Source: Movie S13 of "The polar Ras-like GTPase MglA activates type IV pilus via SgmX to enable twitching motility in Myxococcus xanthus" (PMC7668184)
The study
The authors label the major pilin, PilA, in living M. xanthus cells to follow type IV pili, the retractile surface filaments that drive twitching motility. They ask how pilus activity is controlled in space, and study the small GTPase MglA and the protein SgmX.

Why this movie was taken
It allows labelled pilin and a SgmX variant to be viewed in the same cells. Strain RM393 makes SgmX-mimB, a variant truncated at its C terminus by a frameshift, fused to mCherry; MglA is present. The strain also makes PilA-D71C alongside normal PilA; the added cysteine is labelled from outside with a maleimide-reactive Alexa Fluor 488 dye. Cells are on carboxymethylcellulose-coated glass in a flow chamber, imaged by TIRF microscopy. Top panel: labelled pilin. Bottom panel: SgmX-mimB-mCherry, same field. Both are shown in greyscale. One frame every 2 s for 2 min; clock in seconds. Scale bar 3 µm.

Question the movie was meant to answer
Where in each cell are the labelled pilin and the SgmX variant found over time, and how do the two distributions compare?

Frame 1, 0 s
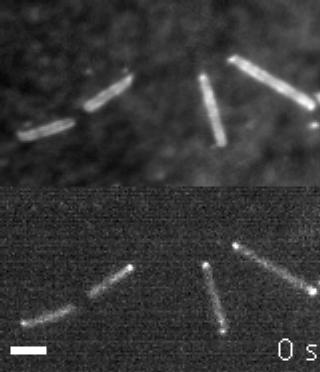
Myxococcus xanthus is a rod that twitches by extending type IV pili from a pole, attaching them and retracting them. PilA subunits are stored in the inner membrane, assembled into the filament by a polar machine and returned to the membrane on retraction. In wild-type cells, other work places GTP-bound MglA at the leading pole, where it acts with the TPR-repeat protein SgmX to promote pilus activity, so pili normally work at one pole at a time. Here SgmX has lost its C terminus while MglA remains, and the experiment asks whether the variant still settles at poles, at one or both, and whether pili appear there.

At the start, labelled PilA fills the envelope of all four complete cells, brighter along the edges in the two leftmost, consistent with a large membrane pool, perhaps partly fed by retracted pili. Pilus candidates are few: a short stub at the lower pole of the steep middle cell and small spots near the left-hand cells, which could also be shed pilin or dye. SgmX-mimB is diffuse in the cell body with polar clusters: mainly at one pole in the two left cells, but at both poles, unequally, in the two right cells. One frame cannot show whether pili are active at those poles.

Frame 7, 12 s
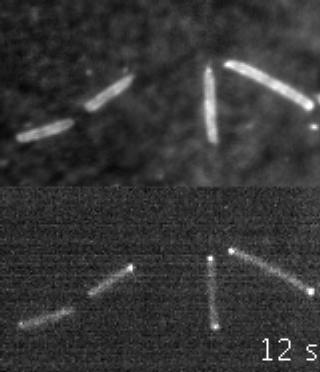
The two right-hand cells are probably being pulled by pili, and both appear to use both poles. A short labelled projection lies at the middle cell's lower pole at 0 and 2 s. That pole then swings toward the projection's side until about 6 s, as expected if a pilus retracted. The cell next shifts about half a micrometre upward, upper pole first, and a filament stands out at that pole at 10 s.

Its neighbour first slips about 0.4 µm backward, lower pole first, until about 6 s, while PilA draws that pole out into a point at 4–6 s. It also shows brief projections at its upper pole at 2, 6 and 10 s. Between 10 and 12 s the upper pole jerks toward the middle cell and the body bends, so the net movement reverses. Alternating pulls from the two ends are the likely cause; flow or loose attachment could contribute, but the left pair barely move.

SgmX-mimB keeps clusters at both poles of the two moving cells, so bipolar SgmX-mimB accompanies pilus-like structures at both ends. PilA still fills the whole envelope, with at most slight brightening at the neighbour's lower pole (about 1.2 times mid-cell), far weaker than the SgmX-mimB clusters.

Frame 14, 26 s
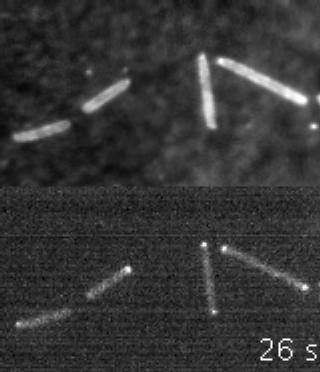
The middle cell's upper pole now appears to be winning a tug-of-war between its two ends. Labelled projections appear at both poles around 14–18 s, a sideways stub at each, and a tapered one extends from the upper pole at 24 s and is gone by 26 s. The cell creeps upper pole first until about 20 s, then faster, advancing about a fifth of its length in all. This fits short-lived pili that attach and retract, with opposing pulls probably slowing the early phase, although detachment or bending out of the TIRF layer could also hide a filament.

Its neighbour shows a short forked projection at its upper pole at 22 s and slides about 0.6 µm in that direction. The left pair shift by only a few tenths of a micrometre.

SgmX-mimB clusters ride along with both poles of the moving cells and neither pole loses its cluster, so net direction here does not require the variant to leave the lagging pole. PilA remains envelope-wide, so its bulk pool does not follow the SgmX-mimB pattern.

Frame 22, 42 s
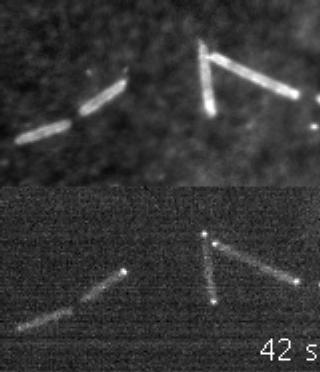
The two right-hand cells keep advancing toward their upper poles, each by about 0.9 µm, the middle one in small steps with pauses. By 42 s PilA extends past its leading SgmX-mimB cluster as a thin, tapered projection, a likely pilus. The neighbour moves in more smoothly although PilA marks a clear slanting projection at its lagging pole at 30 s, so a candidate pilus at the rear does not stop it. It puts out short projections at its leading pole at 38–40 s, and at 42 s a labelled bridge joins that pole to the middle cell's flank. That could be a pilus attached to the other cell, or simply touching envelopes. Gliding could also contribute to such steady movement if this strain retains it.

The upper cell of the left pair drifts about a tenth of its length, lower pole first, away from its bright SgmX-mimB cluster and toward its partner. No pilus is clearly visible at its advancing pole, so a pull from the partner or passive drift remains possible. The partner's outer pole, where its SgmX-mimB sits, shows a forked PilA-labelled tuft at 28–30 s and a separate labelled spot just beyond at 32–34 s, a likely short pilus, possibly shed.

Both moving right-hand cells retain bipolar SgmX-mimB throughout, and the PilA pool stays envelope-wide.

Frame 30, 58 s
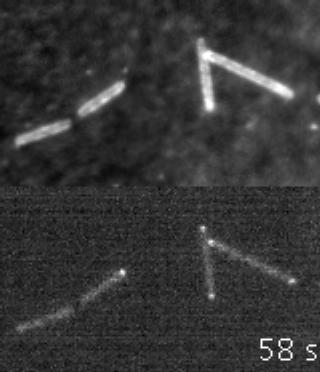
The two right-hand cells pause, separate briefly, then move forward again. The neighbour's labelled bridge thins to a faint thread at 44 s and is broken by 46 s as its upper pole swings clear of the middle cell; from about 50 s it closes in until the envelopes touch or overlap. So the bridge was a transient link, and a side pull or elastic recoil of the cell body could have opened it. PilA marks stubs at the neighbour's lagging pole at 48–50 s and a thin slanting filament there at 54–58 s. Its rear can therefore probably make pili, but since the later filament coincides with forward movement, it exerts no dominant pull.

The middle cell's leading pole keeps changing its projections, with a separate thin filament at 46 s and short tufts until 50 s, without advancing. This suggests repeated pilus extension that gains no grip. The cell then advances about a tenth of its length between 50 and 54 s and stalls.

Both cells keep SgmX-mimB at both poles, though the middle cell's lower cluster flickers faint at 46 and 54 s; PilA stays envelope-wide.

The upper-left cell is not still: it moves about 0.3 µm back toward its SgmX-mimB-rich outer pole around 42–46 s, then about 0.5 µm toward its partner by 58 s. PilA projections stand at that outer pole at 48–54 s, so a pilus pull may compete with drift.

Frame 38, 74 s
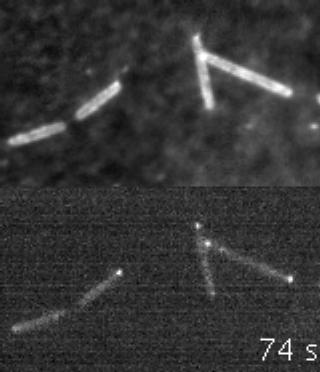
The right-hand pair is now nearly stalled, with small opposing movements rather than steady twitching. The middle cell slips backward about 0.3 µm, lower pole first, at about 60 s, regains the distance by 64–66 s, then edges forward as its upper pole swings away from the neighbour. A PilA-labelled side stub appears at that upper pole at 66 s, while the neighbour shows a short hook at its lagging pole at 64–66 s. Brief pili at either end could be pulling without sustained grip, although contact between the cells may also hold them back.

The lower-left cell moves about a tenth of its length away from its partner, mostly at 66–72 s. Its outer, leading pole carries its SgmX-mimB cluster and is bent or pointed in PilA at 58–60 s, and a short PilA-labelled projection extends from it at 64 s, just before the move, as expected if a pilus attached and retracted. The partner drifts slightly the same way, so flow or loose attachment remains possible. That upper-left cell also shows a thin labelled projection at its own SgmX-mimB-rich outer pole at 64 s, reaching toward a fixed surface spot, yet it does not move that way.

SgmX-mimB stays bipolar in the neighbour. The middle cell's lower cluster fluctuates and is faint at 74 s, through exchange, bleaching or tilt out of TIRF. PilA remains envelope-wide.

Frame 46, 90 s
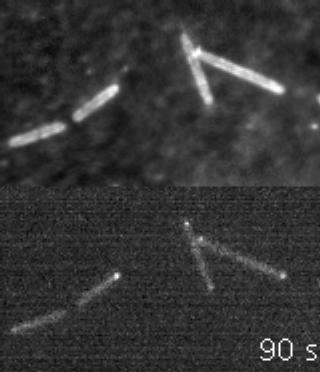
The two right-hand cells now move as a linked pair. The neighbour resumes its advance, by about a twelfth of its length, while the middle cell pivots about 10° about its lower end and edges upward by about half a micrometre. The middle cell's flank gives way by roughly the distance the neighbour's leading pole advances, so the neighbour may be pushing it. The middle cell could equally be pulling itself and dragging its neighbour through a pilus or adhesion: PilA marks a thin filament at its upper pole at 76 s, a candidate pilus at the leading end, and a fine extension there again at 88–90 s.

PilA also marks a hook at the neighbour's lagging pole at 80 s, gone by 82 s, and a bent stub at the middle cell's lower pole at 88 s. These suggest short-lived pili at rear poles too, without reversing either cell.

SgmX-mimB returns at the middle cell's lower pole at 78–80 s and flickers again, brighter at 84 and 88 s and fainter at 82 and 86 s, so its earlier fading was not permanent loss or bleaching. Both cells remain bipolar for SgmX-mimB, with PilA still envelope-wide. The upper-left cell drifts slightly toward its partner, again away from its bright SgmX-mimB cluster.

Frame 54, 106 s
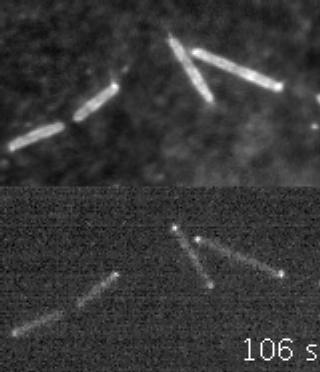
The middle cell breaks its link with the neighbour. They stay joined until 98 s, then between 98 and 102 s its upper pole swings away by roughly 10° while the whole cell slips backward about 0.3 µm, lower pole first; it regains that distance by 104–106 s. The neighbour's leading pole does not follow, so pushing cannot explain this step. A swing combined with recoil fits sudden release of stored tension when the contact failed, perhaps helped by a pull from the lower pole, better than a sideways pull at the upper pole alone. PilA marks a tapered tip at the upper pole through 102 s; it is blunt at 104 s and tapered again at 106 s as the cell recovers, consistent with repeated pilus extension, though no attachment is visible. The neighbour has a short upward projection at 100 s but barely moves.

The upper-left cell shows small PilA-labelled protrusions at its outer, SgmX-mimB-rich pole at 96, 102 and 106 s. It makes a small excursion of about 0.2 µm toward that pole, peaking at 100 s, and then slides back, so a brief pilus pull is possible.

SgmX-mimB remains at both poles of both right-hand cells after separation, so contact is not needed to maintain this pattern. PilA stays envelope-wide.

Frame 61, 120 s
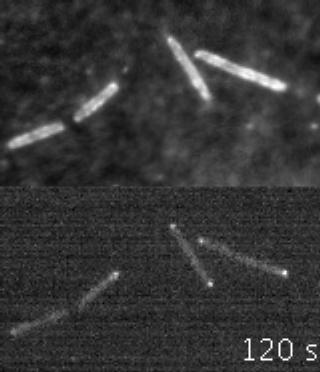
The neighbour now backs away slowly from the middle cell, lagging pole first, by about 0.3 µm, without a jerk. Its SgmX-mimB cluster is the brighter one at the pole it moves toward, while the cluster at its former leading pole dims at 110-118 s but never disappears. A weak pull from that pole would fit, but PilA shows only a blunt corner there at 112 s, so elastic relaxation or drift is equally possible.

The middle cell barely moves. PilA extends a tapered projection from its upper pole at 118 s, shorter and fainter by 120 s, so this pole probably still makes pilus attempts that gain no grip.

The left pair stay put. A labelled spot beyond the upper-left cell's outer pole remains fixed, so it is probably shed pilin or dye on the glass.

Over two minutes, SgmX-mimB stayed bipolar in both right-hand cells, with pilus candidates at either end. In the left pair, candidates arose at the SgmX-mimB-rich outer poles, and none was clear at the facing poles that lack a cluster. Labelled PilA remained mostly envelope-wide: it is at most modestly brighter at cluster-bearing poles (medians about 1.05–1.2 times mid-cell, against about 1.0 at the facing poles), so its bulk pool follows the SgmX-mimB pattern only weakly.

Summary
M. xanthus moves by extending PilA filaments from its poles, attaching them and retracting them; known work ties polar activity to MglA and SgmX (PMC7519303). Here SgmX-mimB stays clustered at both poles of the two longer, right-hand cells, while the shorter left-hand pair carry it only at their outer poles.

From 0 to 26 s the middle cell shows brief PilA-labelled projections at both ends and advances upper pole first, probably through unequal opposing pulls; its neighbour first slips backward, then reverses by 12 s. By 58 s the middle cell has moved about 3 µm, and its neighbour about 2 µm. The two touch around 42 s, part by 46 s, and join again from about 52 s. They nearly stall by 74 s, shift together to about 98 s, then part by 100 s as the middle cell swings and recoils. By 120 s the neighbour is backing away slightly.

All four cells drift partly toward the same side while surface specks stay fixed. This rules out stage drift, but flow may add to the pilus-driven movement.

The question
The movie answers this in large part. The SgmX variant is diffuse in the body, with clusters at two poles in both right-hand cells (0, 26, 58, 90 and 120 s) and at the outer pole alone in each left-hand cell; the facing poles stay at body level. Losing its C terminus therefore does not abolish polar localization. Labelled PilA fills the envelope of every cell. It is at most modestly brighter at cluster-bearing poles (medians about 1.05–1.2 times mid-cell, against about 1.0 at the facing poles), while SgmX-mimB clusters reach about 1.6–3 times the body. The match in bulk pilin is therefore weak here; in Movie S12, a longer cell of the same strain has bright PilA clusters, about twice mid-cell, at both SgmX-mimB poles.

The pilus candidates match the variant better. In the bipolar cells they occur at both ends: middle cell, 14–18 s; neighbour, front at 22 s and rear at 30, 48–50 and 54–58 s. In the left pair they occur at the outer poles (lower-left 28–30 and 64 s; upper-left 48–54, 64 and 96 s), and none is clear at the facing poles. This suggests that pili form where SgmX-mimB sits, but there are only four cells, and the projections are short and faint, with surface specks nearby. Without wild-type SgmX here, the truncation's effect cannot be judged.

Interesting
1. The left pair are short and lie end to end, with SgmX-mimB and pilus candidates at their outer poles and neither clear at the facing poles. They may be recent daughters whose new poles have not yet accumulated the variant. This is speculative from one pair; following cells through division would test it.

2. The upper-left cell moves about 1.2 µm away from its bright SgmX-mimB cluster although that pole keeps showing pilus candidates, and it goes briefly the other way at about 42–46 s. Its pili may grip only occasionally while flow or its partner carries it. The displacement is clear, the cause is not. Non-piliated cells and controlled flow would separate these.

3. The middle cell's lower cluster flickers repeatedly, faint at 46, 54 and 74–76 s and back by 78–80 s. The variant may exchange between pole and cytoplasm, or the pole may tilt out of TIRF. Slow bleaching dims the cell bodies by roughly a third but cannot explain recoveries; photobleaching recovery, with a second polar marker, would distinguish exchange from tilt.

